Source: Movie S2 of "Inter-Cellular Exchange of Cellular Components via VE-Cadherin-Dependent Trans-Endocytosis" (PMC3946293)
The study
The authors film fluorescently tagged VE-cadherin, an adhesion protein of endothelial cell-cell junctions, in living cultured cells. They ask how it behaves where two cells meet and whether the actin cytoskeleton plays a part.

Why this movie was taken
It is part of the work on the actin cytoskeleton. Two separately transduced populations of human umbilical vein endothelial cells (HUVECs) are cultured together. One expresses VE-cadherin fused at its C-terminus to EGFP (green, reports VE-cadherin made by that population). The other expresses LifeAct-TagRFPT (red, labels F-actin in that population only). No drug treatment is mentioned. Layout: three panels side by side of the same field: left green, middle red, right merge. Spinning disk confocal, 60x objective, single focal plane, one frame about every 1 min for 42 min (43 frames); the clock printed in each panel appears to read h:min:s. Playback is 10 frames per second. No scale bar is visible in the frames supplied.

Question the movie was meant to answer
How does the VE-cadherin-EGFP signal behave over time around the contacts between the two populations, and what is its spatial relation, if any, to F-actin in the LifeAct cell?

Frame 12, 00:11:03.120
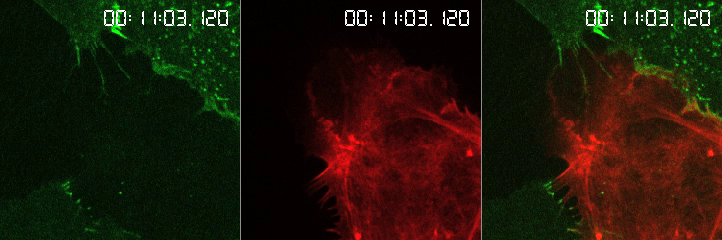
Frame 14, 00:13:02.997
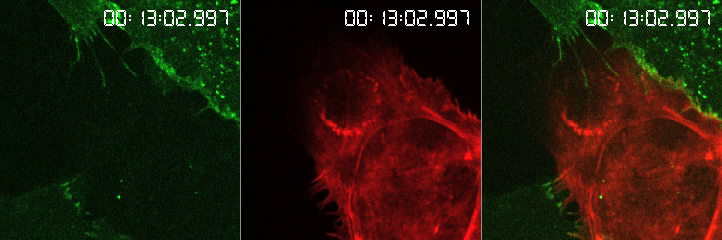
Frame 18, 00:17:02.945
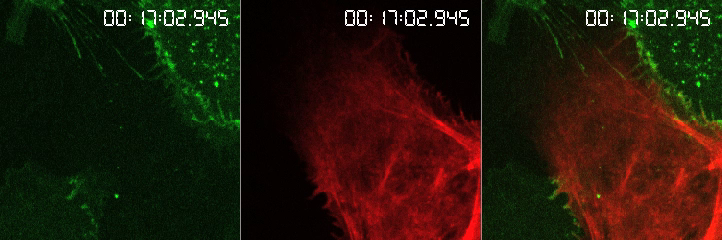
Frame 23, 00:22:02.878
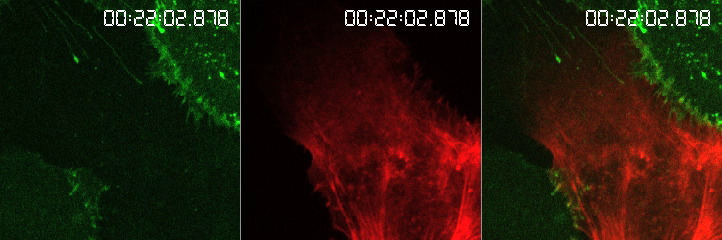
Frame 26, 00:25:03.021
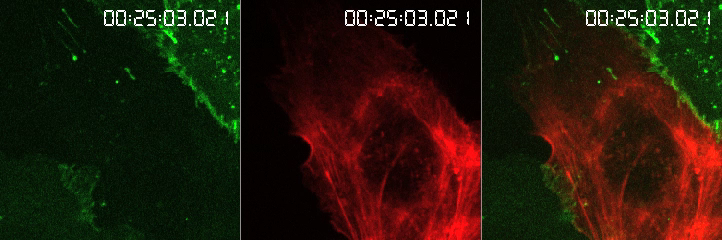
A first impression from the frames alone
Beaded actin rings fire repeatedly at nearly the same place, roughly every 5-7 minutes. Seen: a beaded ring forms at 11-13 min and a second at 18-19 min, with centres almost at the same point in the field although the cell has spread and remodelled between them. The rim of the large central wave grazes this area at about 25-26 min, and a cluster of bright actin puncta appears there at 30 min and is gone by 31 min. Known: excitable actin systems can recur after a refractory period, and endothelial cells can form podosome rosettes, although those usually live longer. Inference: the site has a memory, set by a substrate or membrane feature, or by the neighbour's adherent thread ends that lie in it. The earlier notes call the rings recurrent but do not note the shared position or the rough interval. With only three or four events, periodicity is tentative.

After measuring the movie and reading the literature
Actin rings recur in a spreading endothelial cell
In one human endothelial cell, two of five short-lived actin waves opened as beaded rings at nearly the same place about seven minutes apart, a coincidence that chance and ordinary recurring actin waves can explain, so a site with a memory is not shown.

Two tests the finding needs came out against it or cannot be run. The cell has no fixed marker, so the rings cannot be registered to the substrate. And the shared position is not beyond chance: with five wave events, some pair would lie this close in 14-24% of random placements.

What is seen is real but smaller than claimed. As the actin-labelled cell spreads into space its neighbour is leaving, a ring of bright beads appears at 11-13 min and another at 18-19 min. Direct fits put their centres 10-11 px apart, about 2.6 um, for rings up to 19 um wide. Other fits, weighted to the brightest arc, give less steady centres, and the whole-movie search isolates these rings only when small circles are excluded. Focus does not explain them: fine contrast jumps in the ring region, while bundle and edge stay level and the body rises slightly, where another ring opens. The interior is ten times brighter than cell-free background, so the cell is not perforated.

The first reader counted three or four firings every 5-7 min. The 25-26 min event is the rim of a ring begun 18-20 um away, and the 30 min cluster is the end of a front that entered from the upper left. That leaves two local rings and one 7 min interval. Three of five wave events started elsewhere in this cell.

Threads from the neighbour cannot be the general trigger here. One lies inside the first ring and small green spots lie in the second ring and at the third front, but none was found in five frames of the lower-right and central rings. Faint onset signals of the two site rings lie close together, yet equal peaks occur in quiet frames. Memory is neither shown nor excluded.

Recurring actin waves suffice. In fibroblasts, circular dorsal ruffles in small regions reappear at the same position with a regular rhythm (PMC4289068). Ventral waves move at similar speed (PMC3206032), and rosette-like rings that spread and vanish in minutes occur in breast cancer cells (PMC4370635). Cause, molecular identity and ventral or dorsal position are untested.

The source paper does not mention the rings; Fig 5A, which shows this experiment, skips those times. Three other movies have no actin label. What is new is only one pair of rings in one endothelial cell, of low interest.

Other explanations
1. Local memory of a substrate or membrane feature (about 5%). For: 2.5-2.7 um coincidence while cell texture moved (summed red shift about -7 px in y from f13 to f20); onset signals near (115,82) at f11 and (111-116,80-85) at f18. Against: chance of a shared pair 14-24%; onset peaks (0.28-0.39) are matched in quiet frames 38 and 40 (0.41, 0.45); no further local ring up to f43; residual fits give unsteady centres. Needed test, registration to substrate, cannot be run.
2. Neighbour's thread ends trigger rings (about 5%). For: a green thread (elongation 3.9-6.5) lies in ring 1 at f12-14, 5-16 px from the centre, and compact green spots lie in ring 2 (11-16 px) and at the third front (11-14 px). Against: at f20 the main thread ends at 34 px; 0 of 5 frames of the lower-right and central rings contain any thread or spot.
3. Classical long-lived podosome rosettes (about 5%). For: bright beads. Against: gone in 1-2 min; no podosome marker.
4. Other, including several causes mixed (about 4%).
5. Transcellular hole or focus jump (<1% together): interior ten times cell-free background; no general sharpening at f20, apart from a small rise in the body.

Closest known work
Nearest, passages read: PMC4289068, fibroblast circular dorsal ruffles, with LifeAct imaging: small regions show periodic reappearance at the same position, recovery as short as 1 min and longer for larger rings, contraction, collisions. Same: recurrence in place. Differs: fibroblasts, dorsal, many events. What is left as new here: one pair of beaded rings in one HUVEC; no new behaviour.
PMC3206032 (passages read): ventral F-actin waves in U2OS and other mammalian cells, spots and wavefronts, 1.61 um/min, waves at random ventral sites. Same: speed order and transience. Differs: cell type, not podosome-like.
PMC4370635 (passages read): ventral podosome-rosette-like rings that expand as waves and disassemble within minutes in MDA-MB-231. Same: look and lifetime. Differs: hyperactive ARF6 or EGF, cancer cells.
PMC4320108 (passages read): HUVEC GFP-actin and lamellipodia; the passages returned describe no such rings.
PMC5481797, PMC5902610, PMC5765046, PMC5062568: search snippets only, not opened; fronts or recurrent circular ruffles, and podosome rosettes or clusters named for endothelial cells.

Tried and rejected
Phase correlation for registration: measures cell flow, no fixed fiducial. Tile event list: noisy, though it recovers f13, f20 and f30 at the site. Residual circle fits: biased by uneven rims; their early onset patches (f11 and f17, 3 px apart) used a baseline that included dark ring cores. Backward-only baselines: patches persist but are no larger than peaks in quiet frames. My first statement that the coincidence is mildly unusual is withdrawn: it ignored that any of ten pairs could have matched. A paper on endothelial ventral lamellipodia recalled from memory could not be found or opened.

